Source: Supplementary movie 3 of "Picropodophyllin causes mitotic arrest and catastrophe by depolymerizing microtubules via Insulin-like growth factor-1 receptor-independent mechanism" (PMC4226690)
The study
The authors examine how picropodophyllin (PPP), an anticancer drug known to suppress IGF-1R signalling, acts on the cell cycle and cell division of human cancer cells.

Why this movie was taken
It compares PPP with two reference drugs and the solvent in cells already in mitosis. Human U2OS cells stably expressing mCherry-alpha-tubulin (red, microtubules) and GFP-histone H2B (green, DNA) were held in metaphase with 20 µM MG132, a proteasome inhibitor, for about 90 min before filming. Columns, left to right as labelled: PPP (0.5 µM), NOC (nocodazole, a microtubule destabiliser, 25 ng/mL), STLC (an inhibitor of the motor protein Eg5, 40 µM) and DMSO (solvent control). Rows, by colour: tubulin on top, H2B in the middle, merge at the bottom. The drug or DMSO was added after the first frame. Live widefield time-lapse, maximum intensity projections of Z-stacks with 1 µm spacing, 9 min per frame, 7 frames (about 54 min). No clock or scale bar is printed.

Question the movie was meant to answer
What happens, if anything, to the spindle, the tubulin distribution and the chromosomes of metaphase-blocked cells after each addition, and how do the four conditions compare?

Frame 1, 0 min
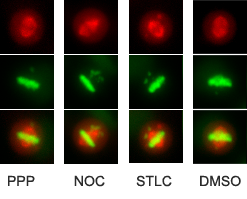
Each cell is held in metaphase with a working bipolar spindle, because MG132 stops the proteasome from destroying securin and cyclin B, so sister chromatids cannot be released by separase and the cell cannot exit mitosis. Normally the spindle is a steady state: microtubules constantly gain and lose tubulin, Eg5 slides antiparallel microtubules apart to support pole separation, and kinetochore fibres pulling from opposite sides keep chromosomes at the equator. The additions test different parts of this: nocodazole attacks the polymer, STLC attacks Eg5, and DMSO shows what the arrest alone does. PPP's effect is the unknown. Since exit is blocked, a later change in the spindle should reflect loss of its maintenance rather than anaphase.

Before any addition, all four cells are rounded, with mCherry-tubulin concentrated in two half-spindles flanking an H2B-labelled plate, over a dimmer cytoplasmic haze that is probably mostly unpolymerised tubulin. Alignment is not perfect: several H2B-positive bodies lie off the plate on one side in the nocodazole-column cell, two in the STLC-column cell, and faint ones in the other two. These are probably uncongressed chromosomes or fragments, and they predate the drugs. The STLC-column cell also has a small tubulin focus apart from its main spindle, possibly an extra pole.

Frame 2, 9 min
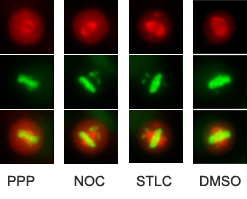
Within nine minutes PPP has taken apart much of the spindle while leaving its two-sided layout: the half-spindles fade from about three to two times the cytoplasmic mCherry-tubulin level, and their remnants draw in by about two-fifths to two faint bands flanking the plate. The display of this cell seems to have been brightened, so its stronger haze alone proves little, but the drop relative to the cytoplasm is not what uniform bleaching gives and suggests polymer returning to the soluble pool. Nocodazole does the same more mildly, leaving a shorter spindle with clear tubulin on both sides of the plate. Because spindle microtubules turn over in seconds to minutes, blocking tubulin addition would be enough. PPP is a close relative of the tubulin binder podophyllotoxin, so direct action is plausible, although the cis epimers of this family, to which PPP belongs, are reported to be less active (PMC4762250), and this movie cannot exclude an indirect route.

The PPP plate persists with a more ragged edge, so the chromosomes lag behind the polymer loss; the surviving tubulin may be the more stable kinetochore fibres. The PPP cell's faint off-plate body is no longer seen.

The STLC and DMSO spindles keep their tubulin and two halves, and each turns together with its plate, as an intact spindle can. Eg5 inhibition has therefore not collapsed this preformed spindle so far. A faint third off-plate body now shows in the STLC cell, across the plate from the other two.

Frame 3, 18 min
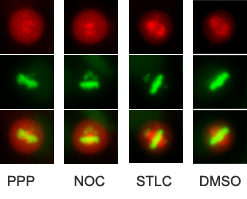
Nocodazole is now catching up with PPP. The half-spindles shrink to two small tubulin patches close against the plate while the cytoplasm becomes more evenly filled with mCherry-tubulin, as expected if polymer keeps returning to the soluble pool. The uncongressed chromosomes turn with the plate and now sit closer to it, around the larger patch. They probably remain tied to a pole that is being drawn inward as its microtubules shorten. The plate itself stays compact, so short kinetochore fibres may still be holding it under balanced tension.

In the PPP cell little spindle polymer was left to lose. Only faint tubulin streaks remain by the plate, which is now kinked and uneven, consistent with weakening alignment forces.

The STLC cell keeps two bright half-spindles and a straight plate, so Eg5 is still dispensable for holding these poles apart. The DMSO spindle also stays bipolar. Its plate looks narrower and turned, probably because it is now seen more edge-on, so rotation alone is not a drug effect.

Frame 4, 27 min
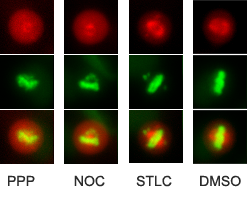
Chromosome order now begins to fail in the two cells that lost spindle polymer. In the PPP cell mCherry-tubulin is almost uniform, with only a faint central remnant, and the H2B plate shortens and broadens into a loose, bent mass. With few fibres left to pull in opposition, chromosomes probably drift out of alignment. This is unlikely to be anaphase, since no two sets move apart.

The nocodazole cell follows, although its tubulin has almost stopped changing: the larger and the weaker patch still flank the plate with the same spacing and nearly the same contrast against the cytoplasm. Its remaining polymer may therefore have reached a new, much smaller steady state at this dose. The plate nevertheless becomes wedge-shaped, and the formerly separate chromosomes join it as an arc around the larger patch. A shrunken pole with short attached fibres would explain the arc, and the standing imbalance between the two patches may be what bends the plate.

The STLC cell stays bipolar with unchanged spacing between its half-spindles, and its plate remains a single bar with the off-plate chromosomes still apart. The DMSO spindle and plate rotate again as a unit, so arrest alone does not dissolve the spindle over this time.

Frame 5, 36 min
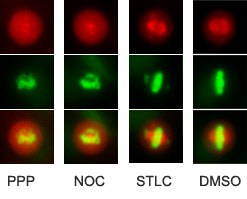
The chromosomes of the two depolymerised cells are now losing what remained of the plate. In the nocodazole cell the arc thickens into a nearly closed ring of H2B around the brighter tubulin focus, and the once-straight plate becomes its broad side. The weaker tubulin patch is still present but smaller, and it has moved nearer the bright focus. This fits chromosomes gathered around shrunken poles that are coming together, held by very short fibres, with little opposing pull left to keep them on an equator. The bright focus does not fade, so a stable remnant, perhaps centrosomal, probably resists this dose.

In the PPP cell, tubulin stays almost uniform and the chromosomes form a lumpy cluster with projecting ends and no clear axis. They stay near the cell centre rather than scattering, and no two sets separate, so this still looks like lost alignment, not anaphase.

The STLC plate stays a single solid bar between two bright half-spindles, which have neither faded nor come closer together. Its off-plate chromosomes remain uncongressed. The DMSO cell keeps its bipolar spindle and straight plate.

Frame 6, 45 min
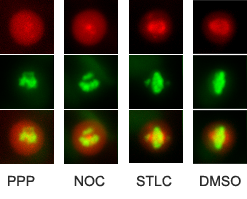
The nocodazole cell's chromosomes still surround one bright tubulin focus, but their ring has opened into a large curved mass and a smaller bar on the opposite side. This resembles separation but is unlikely to be anaphase: the groups are very unequal, no spindle lies between them to pull them apart, and the focus sits at the gap, with the weaker patch close by under the larger mass. The bar probably descends from the chromosomes that never congressed, so the opening may reflect small shifts or rotation of a ring around shrunken poles.

In the PPP cell the faint central tubulin remnant can no longer be told from the uneven texture of the cytoplasm, and its chromosomes draw into a tighter, lumpy cluster. With no clear fibres to spread them, they probably just clump. In these two cells PPP therefore leaves less polymer than nocodazole.

The STLC and DMSO cells keep bipolar spindles. Both plates look broader and lumpier, and because the solvent control does it too, tilt or slight loosening during prolonged arrest explains this better than Eg5 inhibition.

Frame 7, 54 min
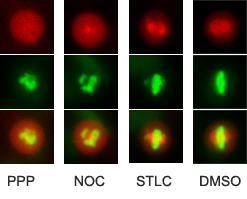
The DMSO and STLC cells still maintain their metaphase spindles after 54 min. The DMSO plate is narrow and straight again between two matched half-spindles, so its broadening at 45 min was probably tilt. The STLC plate has narrowed only partly and stays somewhat wider than at the start, so slight loosening is possible there, but its half-spindles are as far apart as before the drug. Two of its off-plate chromosomes remain clustered on one side, while the fainter body opposite now lies against the plate. In other human cells with long-lived kinetochore microtubules, Kif15 can hold poles apart without Eg5, whereas most RPE-1 spindles collapse (PMC4900577). This may explain the STLC cell's resistance, though nothing here independently confirms that Eg5 is blocked.

In the nocodazole cell the chromosomes rearrange around the persistent tubulin focus into an open, U-like ring. The smaller bar swings partway round the focus but lies only about a tenth farther from the larger mass, which strengthens the case against anaphase. The PPP cell stays at its endpoint, with diffuse tubulin and a compact, disordered chromosome cluster.

PPP therefore behaves like a microtubule destabiliser, faster and more complete than nocodazole in these two cells, and unlike Eg5 inhibition. One cell per condition cannot establish its direct target.

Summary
A metaphase spindle is a steady state: its microtubules constantly exchange tubulin with the cytoplasm, and opposing kinetochore fibres hold chromosomes at the equator. MG132 blocks anaphase, so the movie tests spindle maintenance. At 0 min all four cells had bipolar spindles and H2B plates, with off-plate bodies in each.

By 9 min PPP had cut spindle tubulin from about three to two times the cytoplasmic level and drawn it into two faint bands flanking the plate, consistent with polymer returning to the soluble pool. By 45 min no remnant could be told from the cytoplasm. Nocodazole shrank the spindle more slowly, to two small patches at half the original spacing by 18 min. These held until 27 min; then the weaker one shrank toward the brighter focus, which persisted to 54 min.

Chromosome disorder followed polymer loss. The PPP plate was kinked at 18 min, loose at 27 min and a compact cluster by 45–54 min. The nocodazole plate bent at 27 min, and its chromosomes then surrounded the focus as a ring that later opened. STLC and DMSO cells stayed bipolar, with constant spacing between half-spindles and plates to 54 min, although these turned or tilted.

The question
PPP disperses most spindle tubulin within 9 min and then disorganises the chromosomes, without anaphase-like separation. Nocodazole acts similarly but more slowly and leaves a tubulin focus. STLC and DMSO preserve bipolar spindles and plates, so neither prolonged arrest nor Eg5 inhibition, if effective here, reproduces the PPP result.

The comparison is clear for these four cells: 0 and 9 min show the rapid loss, 18–27 min the lag before chromosome disorder, and 45–54 min the endpoints. The mechanism is answered only partly. Microtubule destabilisation fits best, but direct tubulin binding and independence from IGF-1R are untested here, and one cell and one dose per drug limit ranking.

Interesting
1. The nocodazole cell keeps one bright tubulin focus encircled by chromosomes (36–54 min), with a weaker patch drawing near it, whereas this PPP cell leaves none distinguishable. Yet a PPP cell entering mitosis in a companion movie keeps bright tubulin foci among its chromosomes, so loss of all foci is not a fixed PPP effect. The focus could be a centrosomal remnant or converging poles with short, stable fibres. It is clear, its identity uncertain. Test: stain centrosomes and kinetochores after a dose series of both drugs.

2. Plates outlast most of their spindle polymer: PPP's persists at 9 min and is only kinked at 18 min, and nocodazole's bends at 27 min while its remaining tubulin is steady. Residual kinetochore fibres, or slow drift and chromosome cohesion, could explain this. The lag is fairly certain, its cause is not. Test: image kinetochore fibres and inter-kinetochore stretch at shorter intervals, and check cold-stable fibres.

3. Two off-plate chromosomes in the STLC cell fail to join its plate over 54 min despite a bipolar spindle; a third body, first seen opposite at 9 min, lies against the plate by 54 min. The first two predate STLC, so faulty attachment, pole trapping or the possible extra pole, whose tubulin focus stays faintly visible throughout, could be responsible. Persistence is fairly certain, cause speculative. Test: label centrosomes, kinetochores and CENP-E in MG132-arrested cells with and without STLC.

